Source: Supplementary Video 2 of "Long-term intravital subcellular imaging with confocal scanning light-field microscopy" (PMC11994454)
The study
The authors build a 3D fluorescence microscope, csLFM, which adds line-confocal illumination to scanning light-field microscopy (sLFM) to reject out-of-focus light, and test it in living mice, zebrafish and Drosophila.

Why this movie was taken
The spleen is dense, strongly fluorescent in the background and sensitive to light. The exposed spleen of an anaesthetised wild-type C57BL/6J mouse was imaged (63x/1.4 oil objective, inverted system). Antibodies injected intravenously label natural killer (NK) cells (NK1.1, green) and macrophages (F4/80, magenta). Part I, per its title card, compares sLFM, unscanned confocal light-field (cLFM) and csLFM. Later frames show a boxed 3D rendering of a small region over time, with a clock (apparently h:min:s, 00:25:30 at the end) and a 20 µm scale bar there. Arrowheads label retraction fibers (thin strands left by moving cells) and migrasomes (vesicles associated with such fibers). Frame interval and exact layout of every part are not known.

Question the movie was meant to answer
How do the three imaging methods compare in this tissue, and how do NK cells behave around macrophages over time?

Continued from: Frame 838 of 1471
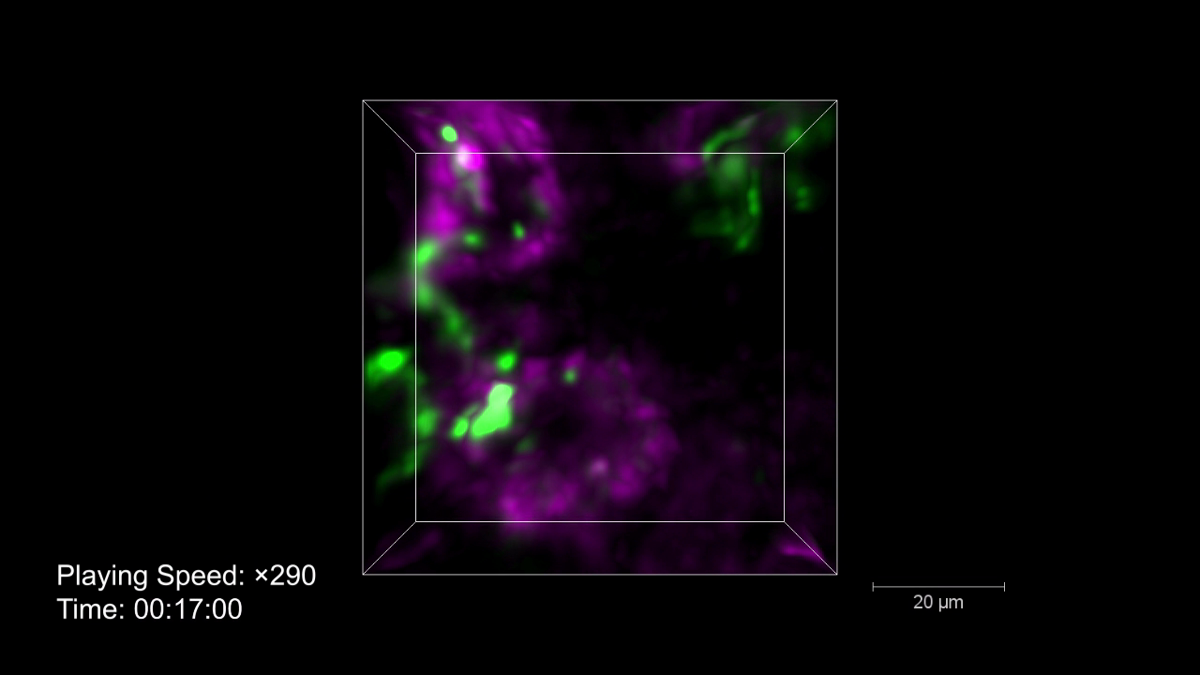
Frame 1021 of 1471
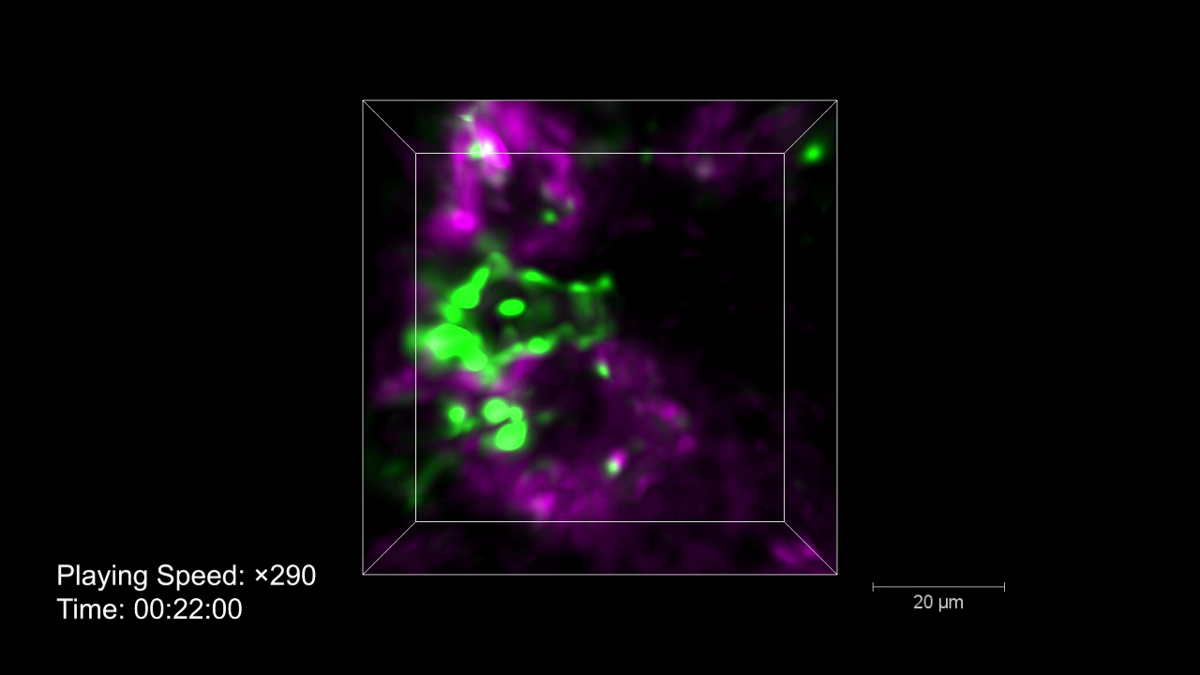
An NK cell squeezes between the two macrophages and then crawls away, leaving membrane behind. The recording loops, so the order comes from its clock. The cell is at the lower macrophage's side by 15:30 and spreads there in fragments and lobes from 17:30. It becomes a clear body in the gap by 20:00–20:30 and stretches to about 17 µm by 22:00, with NK1.1 concentrated at its rear. It advances little until 23:00, then its rear moves about 17 µm by 25:30, nearly 7 µm/min on the overview scale. Slow passage followed by release suggests adhesion or confinement, then rear detachment.

The departing cell trails a thin strand about 6–7 µm long, labelled a retraction fiber, with a roughly 1 µm dot, labelled a migrasome, near the lower macrophage's rim. That size lies within the 0.5–3 µm reported for migrasomes (PMC11473597). This is the first linked trail here, though shape alone identifies the vesicle and uptake is not shown. F4/80 at the fiber's tip could be adhering macrophage membrane or overlap.

The older NK1.1 body was at the macrophage before this cell arrived and stays there, becoming lobed. The beaded strand at 17:00 was probably the arriving cell's edge. The other NK cell, beyond the upper macrophage, crosses the far side of the box by 18:30 and fades from view by 20:00.

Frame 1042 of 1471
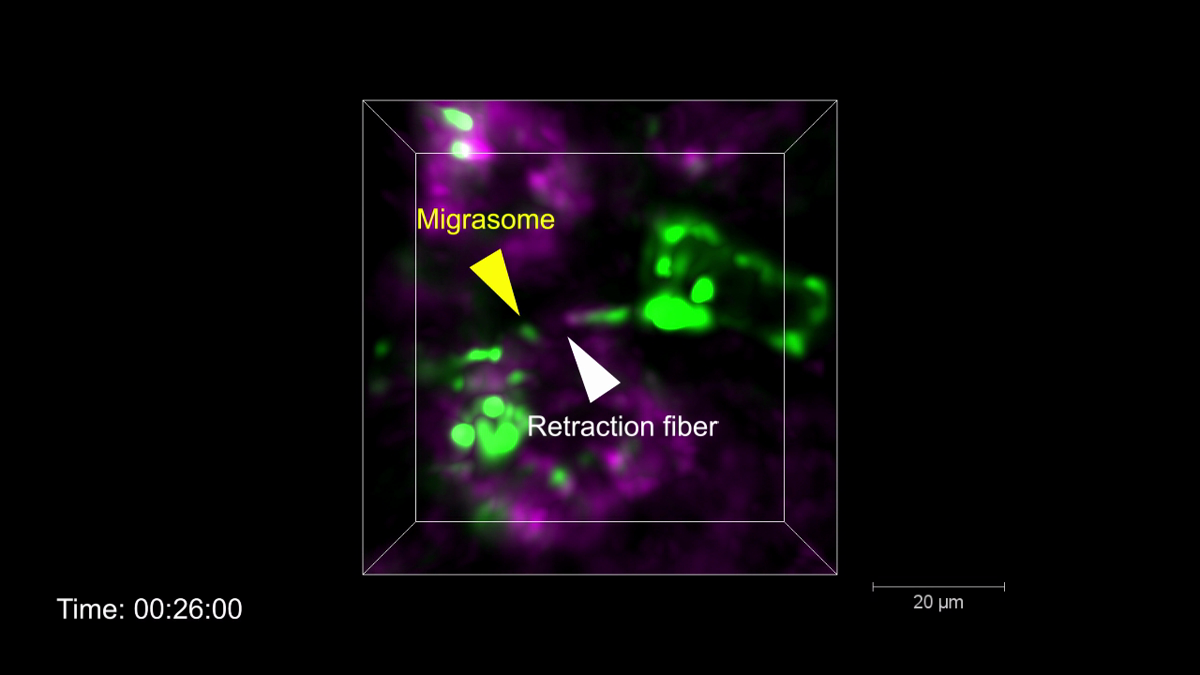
The NK cell frees itself from the macrophage in stages: its front advances first and its rear gives way later, so adhered membrane is stretched and partly left behind. From 22:00 to 23:00 the whole cell advances by only about 1 µm. By 24:00 a rounded body about 11 µm wide has cleared the gap, but a narrow neck ties it to an NK1.1-rich rear still at the macrophage rim. By 25:00 its front has gone about 10 µm further and the rear has followed by about 8 µm; by 25:30 the rear has drawn into the body. Rear actomyosin contraction probably works against persistent adhesion here.

A tether that joins the rear to a curved row of NK1.1 beads at 24:30 becomes faint at 25:00. It gives way at 25:30 to a shorter fiber and a separate dot, the labelled migrasome, which fits breakage and shedding during detachment. F4/80 marks the fiber's near end, which holds roughly the same place from 25:00 to 25:30, favouring anchorage to macrophage membrane. NK1.1 remnants lie at the rim beside the older body, so this cell may have added to it, but uptake remains unseen.

A further NK1.1-ringed outline appears beside the lower macrophage's far side at 24:00–25:00, probably another NK cell passing. The view at 26:00 matches 25:30, probably a held image.

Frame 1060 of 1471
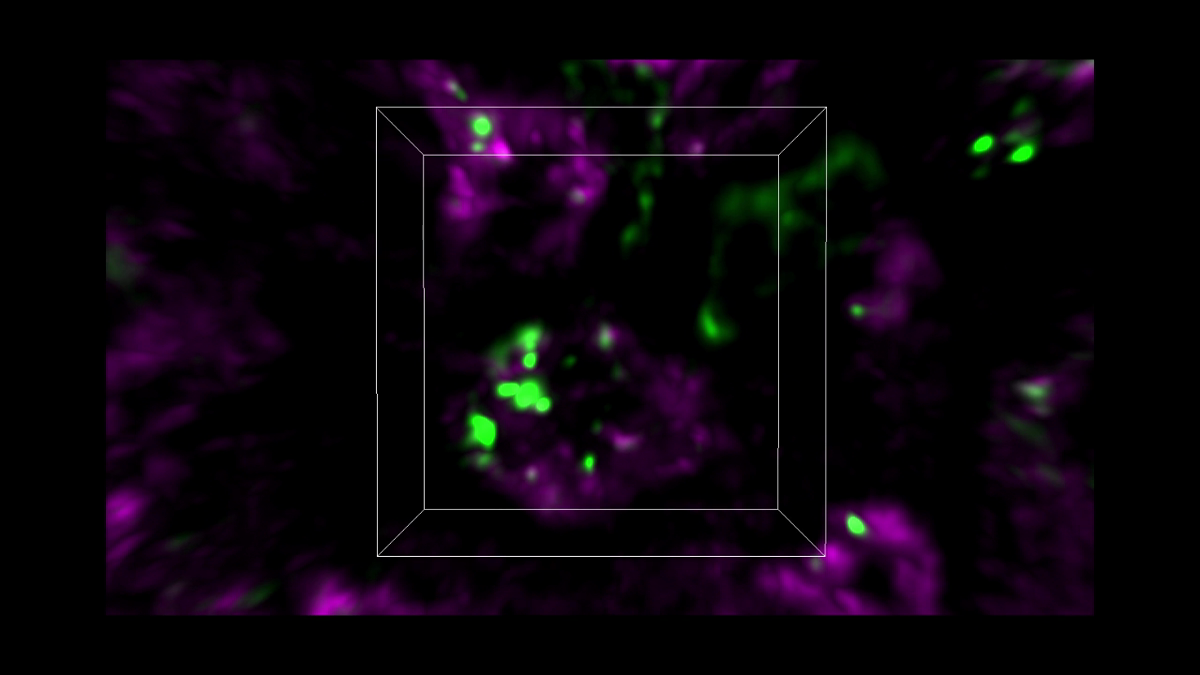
The clock is gone, and the tissue has jumped to an undated time that is neither 25:30 nor the sequence's start, probably some time after the passage. The NK cell that sat at the box's corner at the start is absent, and the departing NK cell, its fiber and the labelled migrasome are gone too. Because the interval is unknown, this gives no migration speed, and the loss of the migrasome could be uptake, drift or movement out of view.

The lower macrophage still carries NK1.1, now several bright lobes and separate spots along one side rather than the row of beads and diffuse patch seen at the start. The upper macrophage keeps a bright NK1.1 spot, as it had at 25:30. If this is later, NK1.1 material stays on these macrophages after the NK cell has left, as captured membrane would, though antibody bound directly could also persist. Some of it was already there at 14:30, so that passage was not the only source. NK1.1 spots also sit on F4/80 rims outside the box, so the association is not unique to this macrophage.

Two dim, thin NK1.1 processes reach into the box, one beside the upper macrophage and one about 10 µm long that ends in a bright tip. They may be protrusions of NK cells mostly out of depth, or trailing membrane.

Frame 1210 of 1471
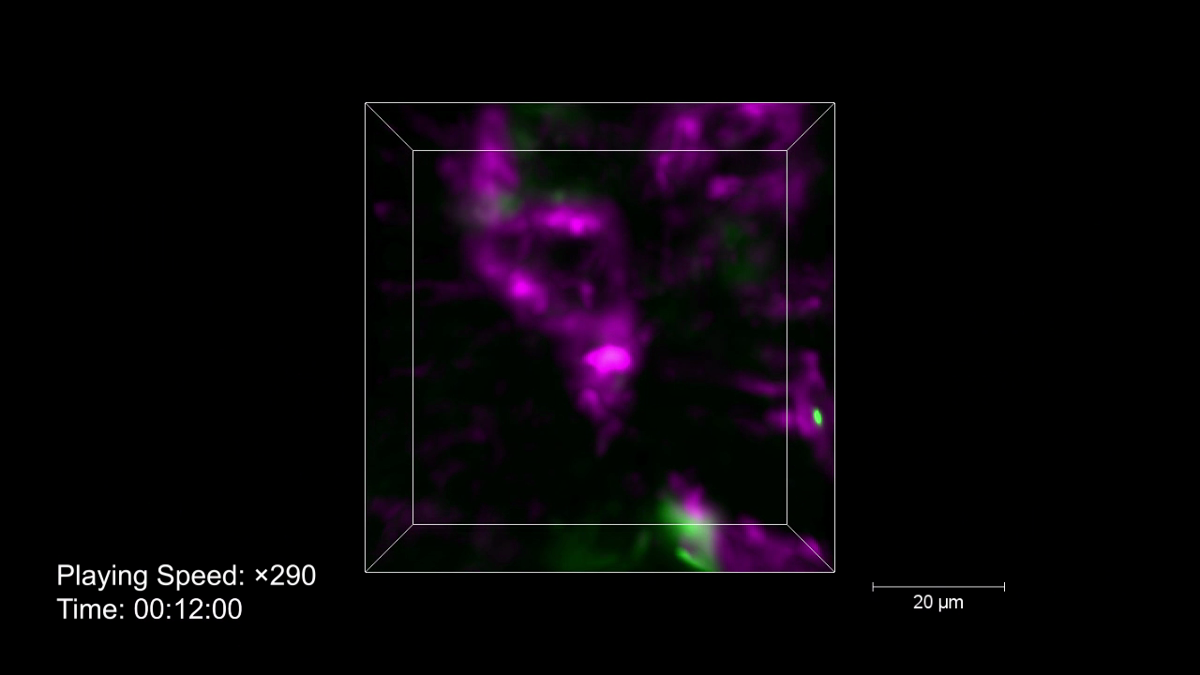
The NK cells have rearranged among macrophages that largely keep their places, supporting the picture of mobile lymphocytes among resident phagocytes. The movie jumps back to 12:00, before the first sequence began at 14:30, so this is not continuous migration. The brightest NK cell is angular and armed here, where it was ring-shaped at 14:30, while the nearby figure-eight macrophage remains recognisable.

The macrophage from the previous box already carries a compact NK1.1 body at its rim. This material therefore predates the NK cell that squeezed past later, and an earlier visitor or directly bound antibody must explain it.

The new region adjoins the earlier one. Its macrophage, roughly 25 µm long, surrounds a dark pocket, possibly its nucleus, and tapers into a process with a bright F4/80 clump, perhaps folded membrane. In the undated, probably later view just before, two bright NK1.1 spots lay at this process tip, overlapping F4/80; at 12:00 only faint NK1.1 overlaps the clump. At the region's other end, NK1.1 overlaps an F4/80 patch, probably the upper macrophage of the earlier region, at the edge of a curved NK cell just outside the box. A roughly 1 µm NK1.1 dot sits on a neighbouring macrophage, but no fiber identifies it as a migrasome.

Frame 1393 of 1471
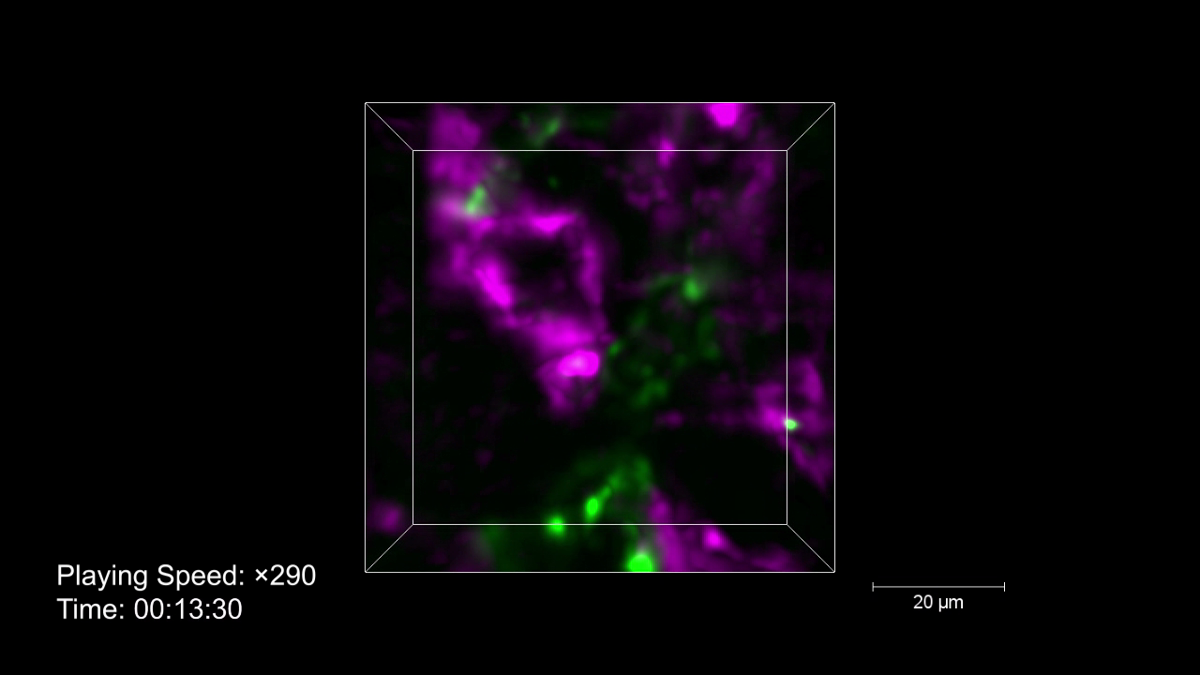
An NK cell crawls past the macrophage's tapered process and leaves a labelled fiber and migrasome at its tip; the recording loops, so its clock gives the order. From 12:30, dim, dotted NK1.1 membrane shifts toward the process while an NK cell enters from the patch by the earlier region. The two meet by 14:00, so the dim membrane is either a second cell or that cell's extension. The spread cell then links process and patch, matching the NK cell seen at the earlier box's corner at 14:30. That candidate source of the beads therefore crawled on to this macrophage.

By 17:00 it has drawn off the F4/80 patch, leaving NK1.1 spots there that persist to 25:30. By 18:00 an NK cell about 10 µm wide sits at the tip with a bright cap behind. Within a minute its front advances about 5 µm while the cap moves little and breaks into bulbs, so the cell stretches, probably because its rear still adheres.

By 24:00 the cell body is gone and a beaded strand runs from the process to a bright NK1.1 mass about 3–4 µm wide, probably the departing rear. By 25:00 the mass has left, but the bead remains beside the process. This repeats the earlier passage and supports anchored-membrane shedding. Uptake remains unseen; the fiber's absence now reflects the return to 13:30.

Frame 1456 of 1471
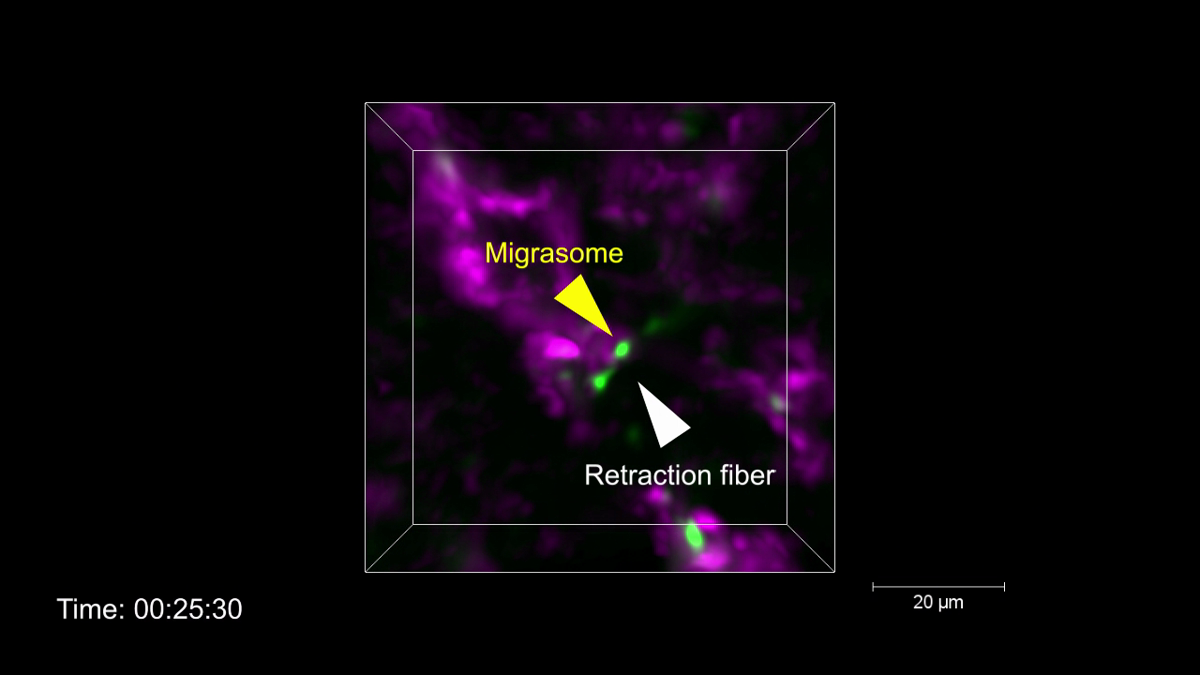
The NK cell's rear holds near the macrophage while its body pulls away, leaving adhered membrane behind; this replays the passage already described, so it is not a second event. At 15:30 the cell spreads between the process and the neighbouring F4/80 patch and sends a faint arm along the process, making it the likelier traveller, though the dim membrane could still be a second cell. It leaves the patch and rounds up by 18:00, a pause of several minutes beside the tip. Its front then advances about 11 µm by 20:00 while the rear follows roughly 4 µm, so the rear lagged rather than stayed fixed. By 22:00 most of the body has left, and the beaded strand's near end holds its place through 24:00.

At 25:30 two linked dots remain there, about 3 µm apart, one labelled a migrasome. F4/80 runs along the strand from 22:00 to 25:00, suggesting that macrophage membrane is attached to it or drawn out with it, or simple overlap. A faint NK1.1 spot also marks the process tip from 20:00, and another stays on the neighbouring patch after the cell draws off it. In the undated, probably later overview, two bright NK1.1 spots sat at this process tip, so the deposit may persist. All this fits deposition on macrophages, but engulfment is not shown.

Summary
In the mouse spleen, NK cells travel singly among F4/80-positive macrophages that largely keep their places. Part I (to about frame 703) shows a single volume with no visible cell behaviour; Part II shows the same field at other times. Two adjoining regions, on one clock, show two NK passages. In the first, an NK cell was beside a macrophage by 15:30, filled the gap between two macrophages from about 20:00 and barely moved from 22:00 to 23:00. Its front then advanced before its rear, and by 25:30 it trailed a fiber, with a separate dot labelled a migrasome. In the second, an NK cell spread between two macrophages by about 15:00, drew off one by 17:00, rounded up at the other's process by 18:00, stretched by 20:00 and had mostly left by 22:00. Two linked dots remained at 25:30. Adhesion probably held each rear while the front crawled on, drawing out membrane that was partly left behind. Shedding beside macrophages is therefore well supported; the vesicles' identity rests on shape and the authors' labels, and engulfment is not shown.

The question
The movie answers this partly. On imaging, the comparison is fairly clear: sLFM buries most macrophages in haze (frames 37, 703), cLFM removes haze but fuses puncta and thin strands (frame 337), and csLFM separates macrophage patches, NK rims and beaded strands (frames 520, 703). There is no independent ground truth, and background rejection may exaggerate gaps in membrane. On behaviour, NK cells crawl past macrophages, pause, stretch and leave fibers and dots at or near them (frames 838–1042, 1393–1456). The insets' 20 µm bar disagrees almost twofold with the overviews' 50 µm bar; the overview scale, which gives lymphocyte-sized NK cells, is used here. Only two passages are shown, in chosen regions, so their frequency, any preference for macrophages, and delivery into them remain unknown.

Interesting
First, F4/80 marks the near end of the first NK cell's fiber as the cell leaves (frame 1042) and runs along the second cell's strand. NK membrane may be anchored to macrophage membrane, or may pull some away. Confidence is low to moderate, because overlap in depth is possible. Integrin blockade and genetically encoded membrane reporters in each cell type would test this.

Second, NK1.1 sat on the first macrophage at 12:00 and 14:30, before the recorded NK cell squeezed past, and was lobed by 25:30. An undated, probably later view (frames 1060–1081) still shows NK1.1 there and two spots at the second macrophage's process tip, where only faint NK1.1 was seen at 12:00. Macrophages may keep and accumulate NK membrane over repeated visits. Confidence is low to moderate, as Fc-receptor capture of antibody could look the same. Fc block, isotype controls, NK depletion and a lysosomal marker would separate these.

Third, the first NK cell nearly stopped for a minute, then left at about 7 µm/min, and the second lingered several minutes at macrophage surfaces. This could be receptor probing or simple confinement; in lymph nodes, NK contacts with dendritic cells shorter than 5 min are reported to suffice for priming (PMC11351147). The pauses are fairly certain, their cause is not. Calcium reporters in NK cells, and tracking many passages with and without macrophage contact, would help.

